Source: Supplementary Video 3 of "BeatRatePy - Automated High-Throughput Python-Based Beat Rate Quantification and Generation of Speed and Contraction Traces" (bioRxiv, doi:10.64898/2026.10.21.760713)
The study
The authors present a Python notebook that takes label-free transmitted-light recordings of heart cells or tissue and calculates beat rate, speed and contraction traces from changes in pixel intensity over time.

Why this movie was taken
It is the 3D culture example. It shows an untreated heterocellular cardiac spheroid of human stem cell-derived cardiomyocytes, cardiac fibroblasts and cardiac endothelial cells (seeded 4:2:1; the methods say embryonic stem cell-derived cardiomyocytes, a figure legend says hiPSC). No dye is used. Left: transmitted-light brightfield. Centre: pixel variance, a rolling measure of intensity change over a set number of frames (brighter means more change); its opening frames are black padding. Right: merge, with pixel variance in magenta over the brightfield image. Zeiss Cell Discoverer 7, 5x objective, 37°C. Played at 130 frames per second, described as real time; the printed clock runs from 0.00 to 19.44 s. Scale bar 200 µm.

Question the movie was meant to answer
Does the spheroid move during the recording, where in the image does the pixel variance signal change, and is there any regular timing to it?

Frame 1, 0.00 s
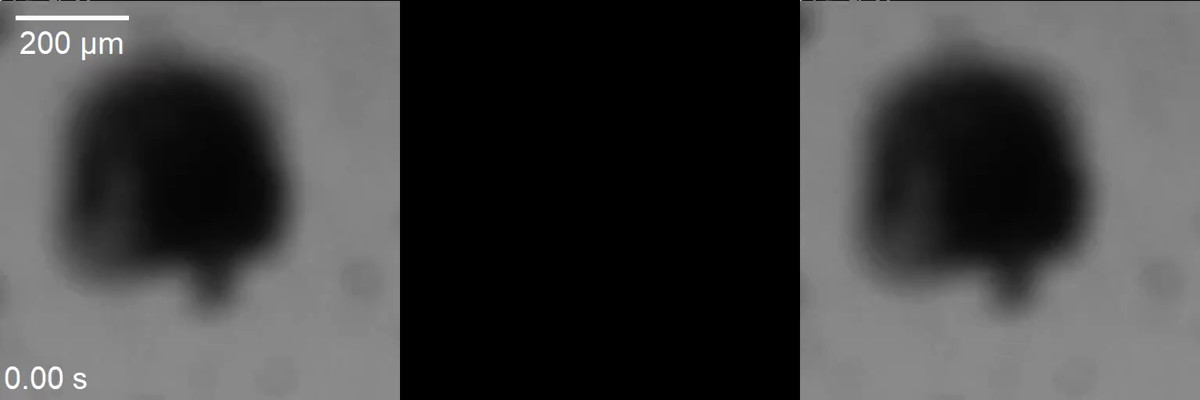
Cardiomyocytes, fibroblasts and endothelial cells have packed together here into one cardiac microtissue, roughly 400 µm across. It is dense enough to block most of the transmitted light, except in a paler lobe at one lower flank that is probably thinner or looser; a small bud also projects from the underside. Brightfield cannot tell the three cell types apart.

In stem cell-derived heart tissue generally, immature cardiomyocytes depolarise spontaneously, and gap junctions carry the action potential from cell to cell. Calcium entering through L-type channels triggers further release from the sarcoplasmic reticulum, myosin pulls on actin, and the tissue shortens, then relaxes as calcium is pumped away. Fibroblasts supply matrix that transmits the force, while endothelial cells send paracrine signals that can tune contraction.

The experiment asks whether this untreated spheroid paces itself, and whether motion alone reveals the rhythm. Because the interior is nearly uniformly dark, movement should change pixel intensity mainly at the margin, the bud and the paler lobe, so a quiet core in the variance map would not mean non-contracting cells.

For now, a single still cannot show whether the tissue is contracted or relaxed. The variance panel is blank padding, so it says nothing yet about beating.

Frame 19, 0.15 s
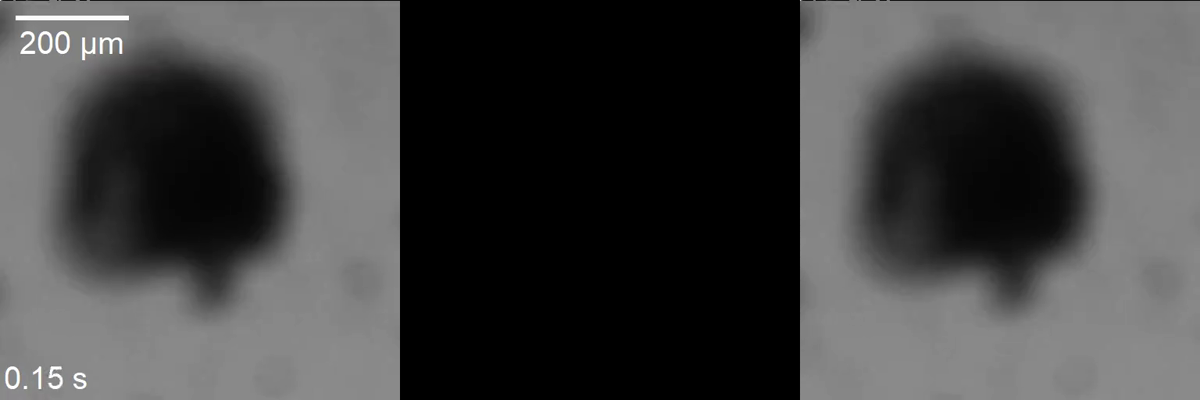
The spheroid starts a beat within these 0.15 s. It holds still for about 0.1 s; then its upper margin and the flank beside the paler lobe push outward, while the opposite flank and the underside draw inward. By 0.15 s most of this stroke is done. Each edge moves only about 1.5-5 µm, too little to catch by eye but clear once edge positions are compared, and the paler lobe darkens by about 3%.

The likeliest reading is that the cardiomyocytes have just fired: calcium has risen, myosin is cycling on actin and the tissue is shortening. In other human stem cell-derived cardiac tissue, twitch force rises in about 0.1 s (PMC5705709), which fits this speed.

The silhouette's area barely changes, so this is not an even squeeze. The microtissue probably shortens along some axes and bulges or tips toward the lobe side, perhaps because its fibres or its contact with the well are uneven. The variance map is still padding, and one stroke says nothing about rhythm.

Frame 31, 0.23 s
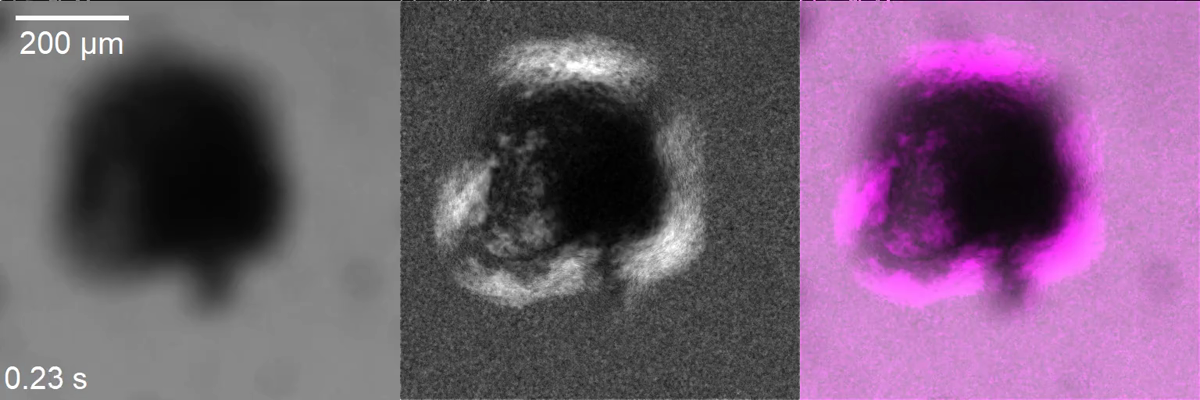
The spheroid has reached its shortened state: its margins complete their stroke by about 0.19 s and then hold. The first variance map therefore shows a movement that is already nearly over, because it pools preceding frames and appears only now that the padding has ended. It marks a broken rim along the top, both flanks and the underside, with mottled change inside the paler lobe, while the tip of the bud and the two upper shoulders stay close to background.

Variance has no sign, but edge positions supply the direction: top and lobe-side flank out, underside and opposite flank in. Part of this is the whole microtissue shifting a few micrometres up and toward the lobe side. The rest is deformation, since the shoulder lying in that direction hardly moves, as a rigid shift would not allow. Specks in the medium stay put, so the stage is not moving.

The cardiomyocytes are therefore probably at peak crossbridge engagement, pulling on fibroblast matrix and one another. The dark core remains uninformative.

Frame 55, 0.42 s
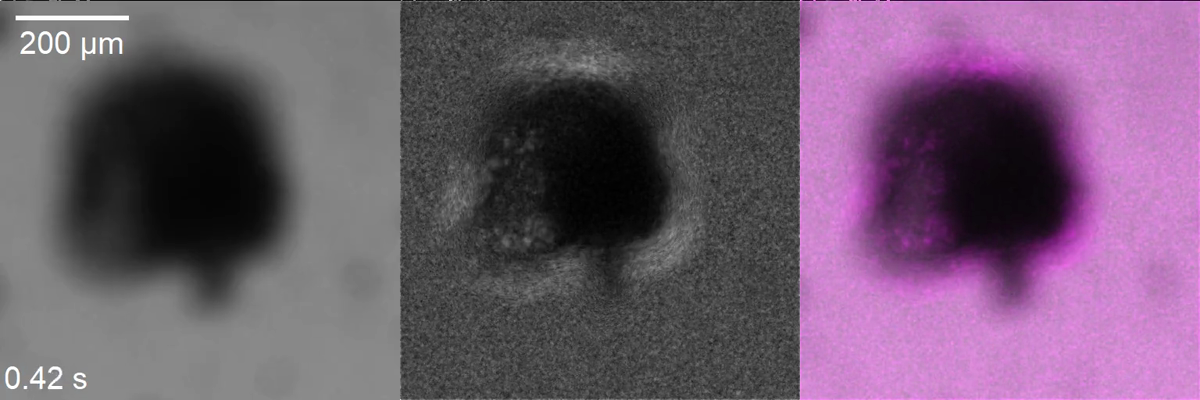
The spheroid holds its shortened shape briefly and then relaxes. Its margins stay displaced until about 0.31 s, start back by 0.35 s and have recovered roughly two thirds of their excursion by 0.42 s. The upper margin and lobe-side flank retreat, while the underside and opposite flank move out again. The variance rim tells the same story with a lag: it fades steeply after 0.27 s, nears background by 0.35 s and returns weakly by 0.42 s in the same places.

Because the second movement reverses the first, the two bursts belong to one beat: a fast stroke, a hold and a return. Cardiomyocytes probably keep crossbridges engaged through the hold while calcium is already falling; as SERCA and the sodium-calcium exchanger clear it, myosin detaches and the strained matrix helps restore shape. The paler lobe brightens again over the same interval.

Rhythm therefore has to be judged from repeated pairs of bursts, since one beat alone makes the rim fade and return.

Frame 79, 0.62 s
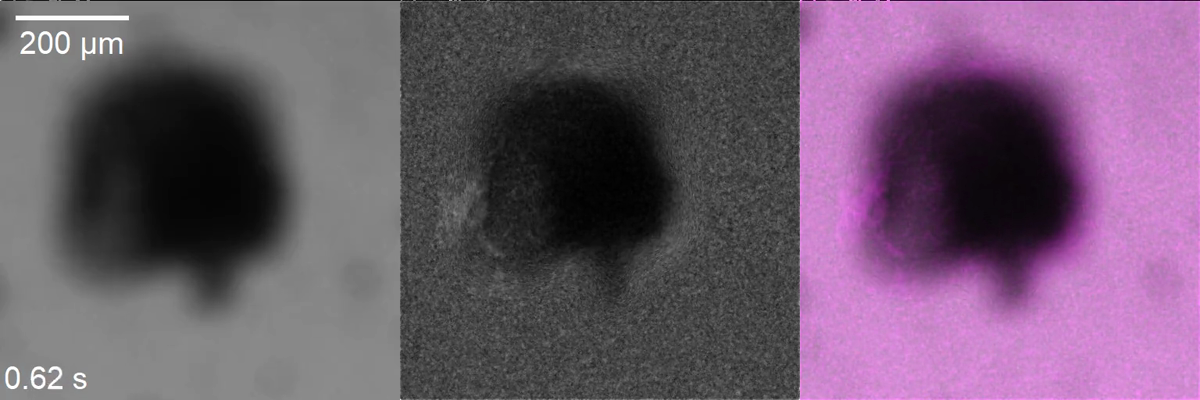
The spheroid completes its relaxation. Its margins are about nine tenths of the way back by 0.50 s and creep to rest by about 0.60 s, so relaxation takes roughly 0.2 s or more, compared with about 0.1 s for shortening. This asymmetry is typical of heart tissue, where calcium is released quickly but removed more slowly. The variance burst strengthens to about 0.50 s and fades until most of the margin and the paler lobe are near background by 0.62 s; its rolling window makes it outlast the movement.

The flank beside the paler lobe stays active longest, as the upper and opposite margins fade. Conduction in stem cell-derived cardiac tissue of about 9-25 cm/s (PMC5705709) would cross 400 µm within about 5 ms, so slower local relaxation or passive recoil of softer tissue seems likelier than late activation. A rest should follow before the next stroke.

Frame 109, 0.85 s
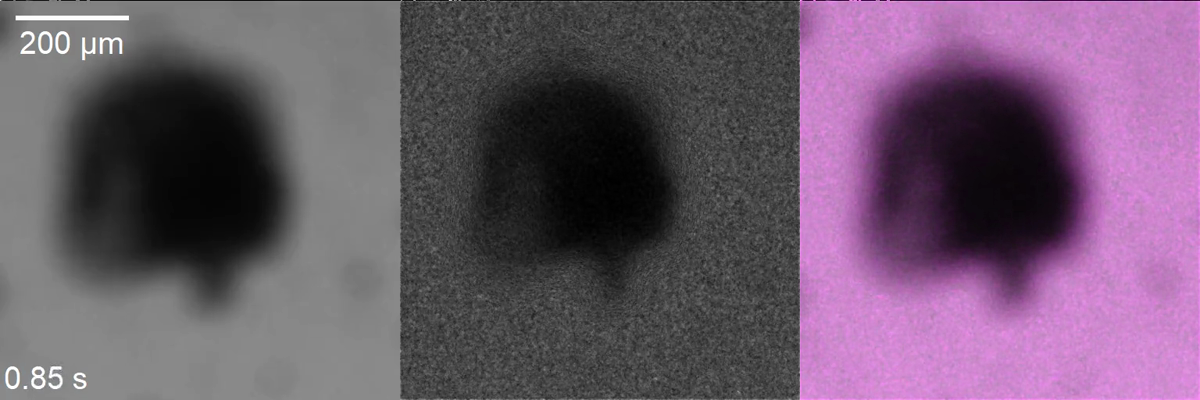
The spheroid has come to rest and stays there: its margins hold their resting positions from about 0.62 s through 0.85 s. In the variance map the flank beside the paler lobe stops last, faint at 0.65 s and near background by 0.69 s, and no margin reactivates. The tissue has thus gone through one full out-and-back cycle, and this is its mechanical diastole.

SERCA and the sodium-calcium exchanger have probably lowered cytosolic calcium, so troponin no longer permits most myosin heads to bind actin. Electrical activity need not have stopped: spontaneously beating human stem cell-derived cardiomyocytes drift slowly toward threshold between beats, with pacemaker current contributing (PMC8245366), and this would be invisible here. Because the stroke and return are brief, the length of this rest will largely set the beat rate. A second fast stroke in the same direction as the first would show that the tissue paces itself.

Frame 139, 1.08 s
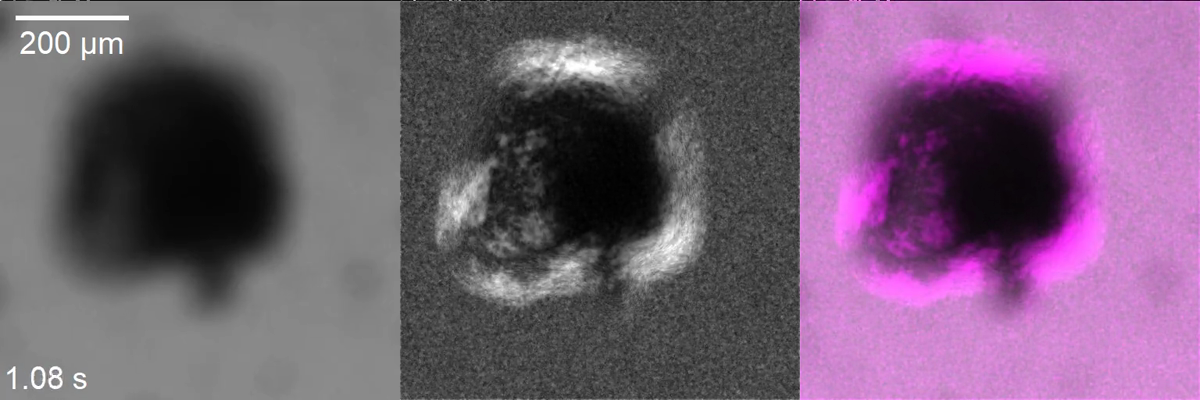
The spheroid has begun its second contraction. It rests through 0.92 s, moves by 0.96 s, covers about four fifths of the stroke by 1.00 s and is nearly fully shortened by 1.04 s. The direction matches the first beat: upper margin and lobe-side flank out, underside and opposite flank in. Variance follows, faint at the top and in the paler lobe at 0.96 s and strong all round by 1.00-1.08 s; its plateau is mostly window memory. This stroke of about 0.1 s, faster than the preceding return, fits calcium-triggered crossbridge cycling. The paler lobe darkens again by about 3%, perhaps as tissue compacts or as denser tissue moves across it.

Near-simultaneous onset around the surface fits cardiomyocytes coupled by gap junctions. At 0.96 s the upper margin is about halfway through its stroke while the lobe-side flank has barely started; this does not locate a pacemaker, because stiffness and shape also decide when an edge moves.

From the first stroke to this one takes about 0.85 s, or provisionally 70 beats per minute. A hold and a slower return should come next.

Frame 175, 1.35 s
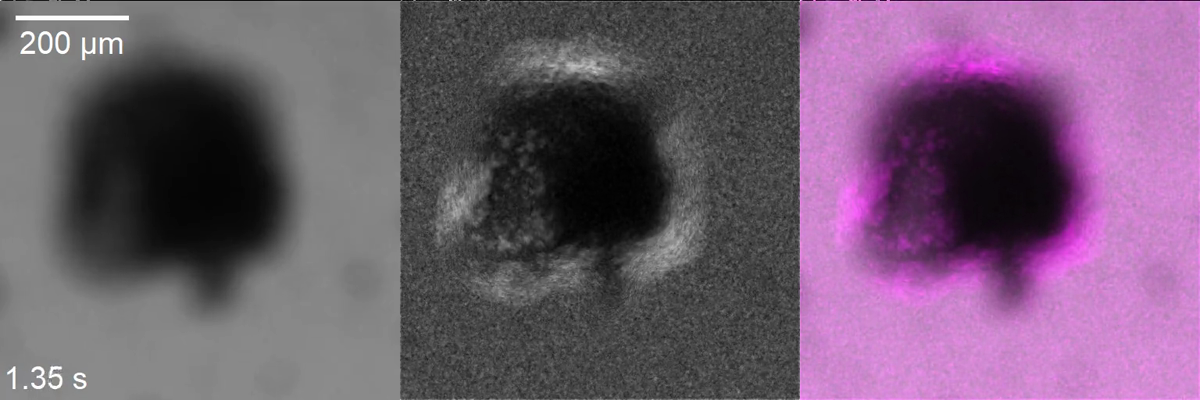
The spheroid holds its shortened shape from about 1.04 to 1.12 s and then relaxes, repeating the first beat. Its margins begin to return by about 1.15 s, are halfway back near 1.25 s and about nine tenths back by 1.35 s, each edge reversing its own stroke. Variance, lagging, stays high to 1.12 s, drops to near background by 1.19 s, returns faintly at 1.23 s along the same margins and in the paler lobe, and levels off by 1.31-1.35 s well below the shortening burst, as expected from a slower movement.

Crossbridges probably keep the tissue near peak shortening while calcium is already falling. As SERCA and the sodium-calcium exchanger remove it, myosin detaches and strained matrix helps the tissue recoil.

The displacement goes out once and back once per pair of bursts, so each pair is one beat rather than two coupled beats. The two lulls, at about 0.35 and 1.19 s, are roughly 0.84 s apart, agreeing with the interval between strokes. One interval cannot establish regularity; the next lull should fall near 2.0 s.

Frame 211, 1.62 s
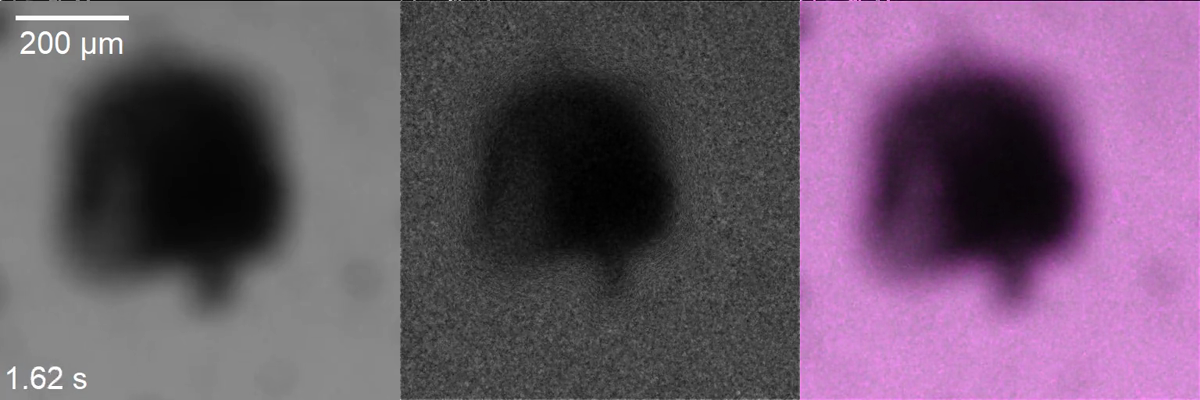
The spheroid finishes relaxing and enters a second diastole. Its margins are back at their resting positions by about 1.46 s, while variance, lagging, falls at 1.42 s, persists mainly at the flank beside the paler lobe at 1.46 s and is near background all round by 1.54 s, staying there through 1.62 s.

The paler lobe has also regained its resting brightness, reversing the darkening of the stroke and matching the return of the edges. Tissue that compacted has probably re-lengthened and thinned as myosin detached, although tilt or a shift of denser tissue over the lobe could contribute.

The same flank stopped last in the previous cycle, so its lag looks like a stable local property. Softer or more matrix-rich tissue recoiling slowly, or cardiomyocytes clearing calcium more slowly, could explain it.

Two complete cycles now agree on a period of about 0.85 s. If pacing is steady, the next shortening should begin near 1.8 s.

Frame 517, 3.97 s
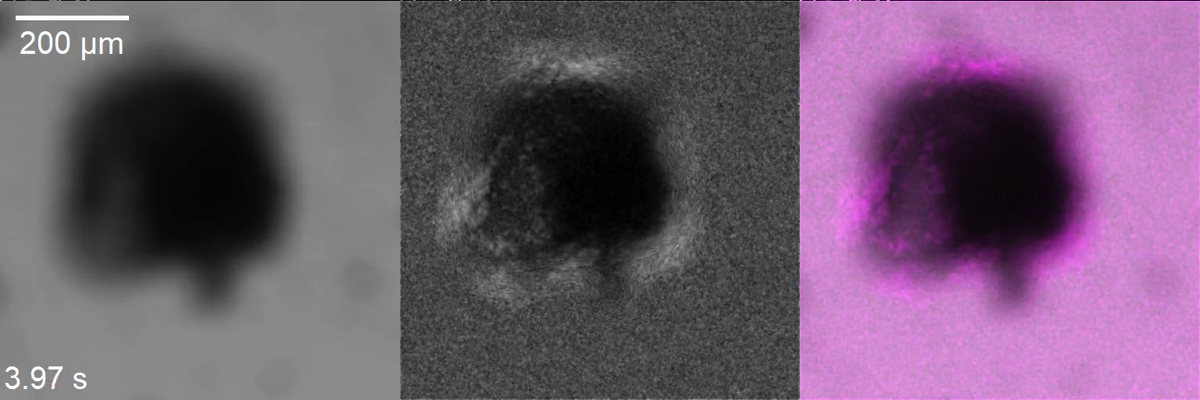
The spheroid makes three more beats, with strokes starting near 1.79, 2.64 and 3.49 s, so none is skipped and the spacing stays at about 0.85 s, or 70 beats per minute. Each has the same form: a fast stroke, a brief hold, a slower return and a rest. In the last, variance is near background from 3.23 to 3.47 s, strongest near 3.62 s, lowest at about 3.75 s and weaker again at 3.85 s; by 3.97 s the margins have almost fully returned, with the map still fading.

The strokes are nearly equal in size and direction, the same margins and lobe patches respond each time, and the resting outline at 3.47 s matches 1.62 s. Cardiomyocytes therefore probably reload calcium stores and return to threshold consistently from beat to beat, while elastic matrix restores resting shape. The flank beside the paler lobe again settles last, still faint at 3.16 s.

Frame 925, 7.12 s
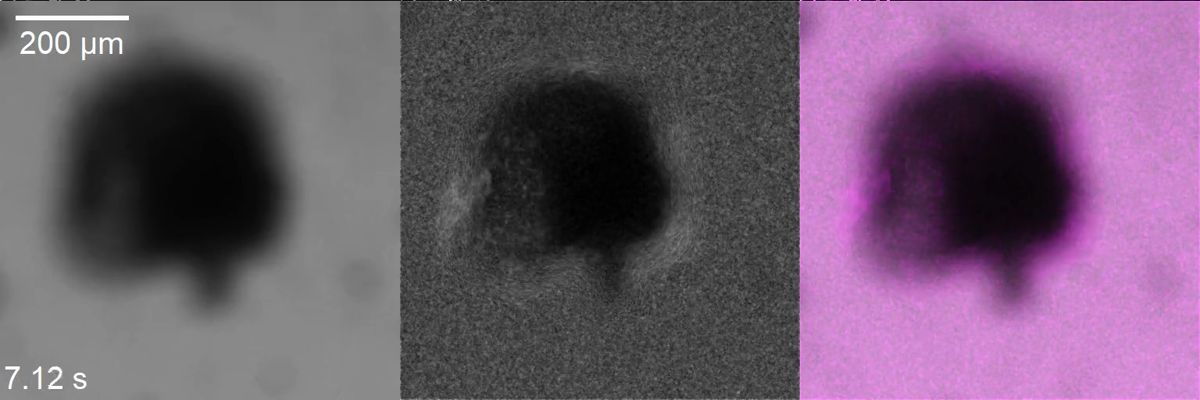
The spheroid makes four more beats, starting near 4.34, 5.19, 6.04 and 6.90 s, with unchanged spacing of about 0.85 s (70 per minute) and no dropped beat. In the cycle from 6.28 s to 7.12 s it relaxes with moderate variance at 6.39-6.51 s, rests through 6.70-6.89 s, shortens strongly by 7.01 s and is just leaving its shortened peak at 7.12 s. Preserved timing and stroke size suggest that the cardiomyocytes' pacemaking and calcium cycling, and the gap-junction coupling between them, remain stable over these seconds.

The flank beside the paler lobe keeps faint variance in both lulls while most other margins fade. This is the tail of its own late shortening rather than an early relaxation: the flank reaches half its excursion about 20 ms after the upper margin, and stays fully displaced when the upper margin has already started back. It thus lags in both phases, which slow calcium removal alone explains poorly; compliant, matrix-rich tissue dragged by its neighbours is a plausible alternative. The resting outline shows no lasting change.

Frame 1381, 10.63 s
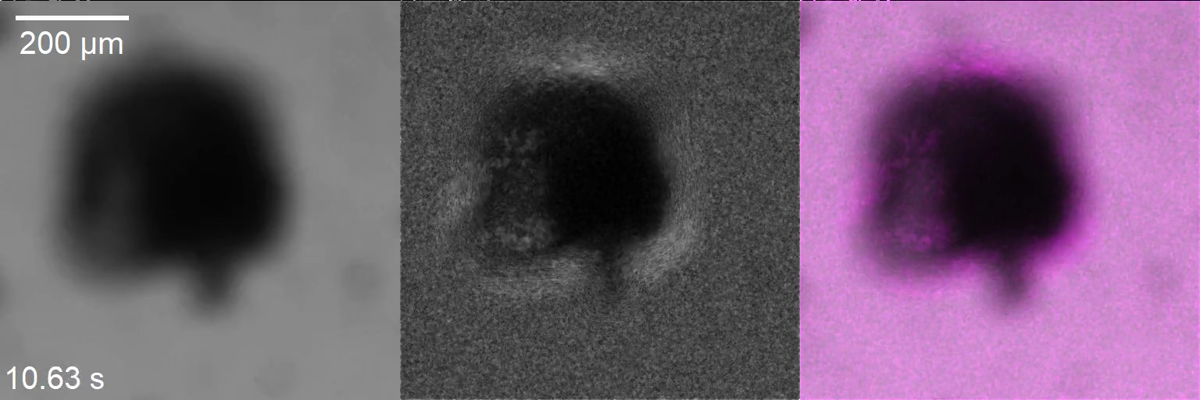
The spheroid is about 60% of the way through relaxation at 10.63 s, after four more beats starting near 7.74, 8.59, 9.44 and 10.29 s. None is missed, the spacing stays near 0.85 s (70 per minute), and the strokes neither weaken nor slow. Around the last one, variance is near background from 10.01 to 10.20 s, just detectable at the top margin at 10.32 s, strongest near 10.42 s, low by 10.51-10.55 s, and weakly back by 10.63 s in a pattern close to that at 9.78 s, about 0.85 s earlier. Pacemaking and calcium reuptake are therefore probably steady.

The flank beside the paler lobe remains active at 10.51 s, when other margins have nearly stopped, and is still faint at 10.63 s while the top and underside are already returning; in the preceding relaxation it strengthened later, by 9.89 s. It thus trails its neighbours in both directions, as compliant, viscous tissue pulled by them would, although local activation or contraction kinetics could also differ.

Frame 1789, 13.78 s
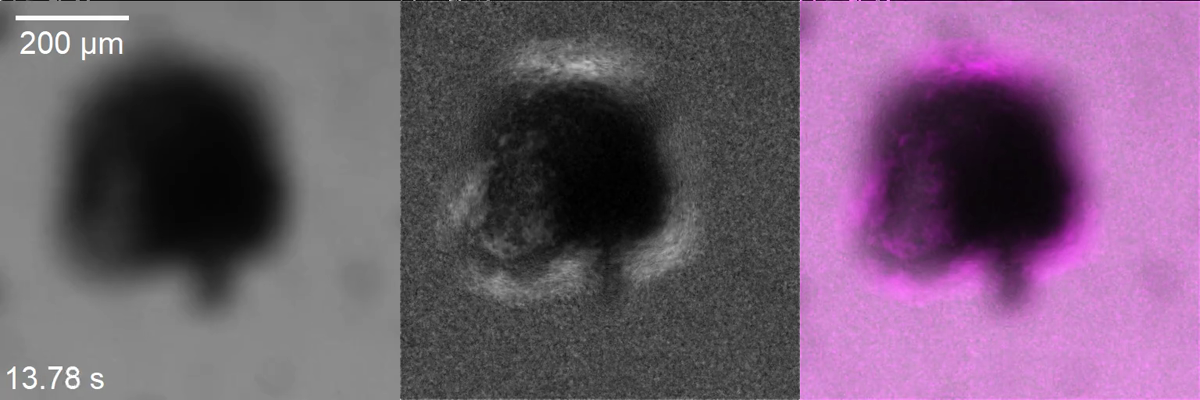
The spheroid completes three more full beats, starting near 11.14, 12.01 and 12.86 s, and by 13.78 s is about four fifths through the stroke of a fourth that began near 13.72 s. Form and pace are unchanged, at about 0.85 s per beat (70 per minute), so the cardiomyocytes probably still reach threshold and recycle calcium steadily. In the sampled beat, shortening variance peaks near 13.0 s, reaches its lull at 13.13 s, gives way to weaker relaxation motion at 13.24 s, and the tissue rests from 13.47 to 13.67 s.

The flank beside the paler lobe again outlasts most margins during relaxation (13.36 s).

The upper opposite flank is faint early in shortening (12.94 and 13.78 s) and strong by 13.05 s. Across beats it reaches half its excursion about 20 ms after the upper margin, much like the lobe-side flank. Such a delay seems long for conduction over a few hundred micrometres; the top and underside probably move first because of uneven stiffness, shape or fibre orientation, and the flanks follow.

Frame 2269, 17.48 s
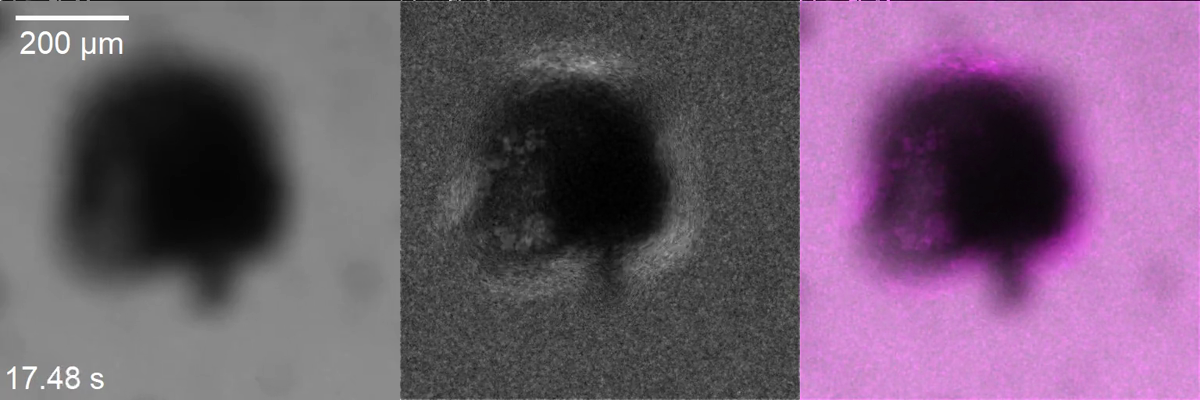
The spheroid completes the beat under way and makes four more strokes, starting near 14.57, 15.42, 16.27 and 17.13 s, still about 0.85 s apart (70 per minute) and of the same form. In the sampled stretch it finishes relaxing between 16.63 and 16.82 s, rests through 16.94 and 17.06 s, begins shortening by 17.17 s, shows its strongest variance near 17.25 s and is about two thirds of the way back by 17.48 s. Stroke size has not fallen, so the cardiomyocytes probably still return to threshold and recycle calcium steadily, with no sign of fatigue.

Both flanks stay moderately active at 17.36 s, when the top has nearly stopped, so late shortening is shared by both sides and is not unique to the flank beside the paler lobe. Only the lobe-side flank is also clearly the last to settle in the relaxation map (16.82 s). Regional stiffness and geometry remain likelier causes than slow conduction, though variance cannot measure either.

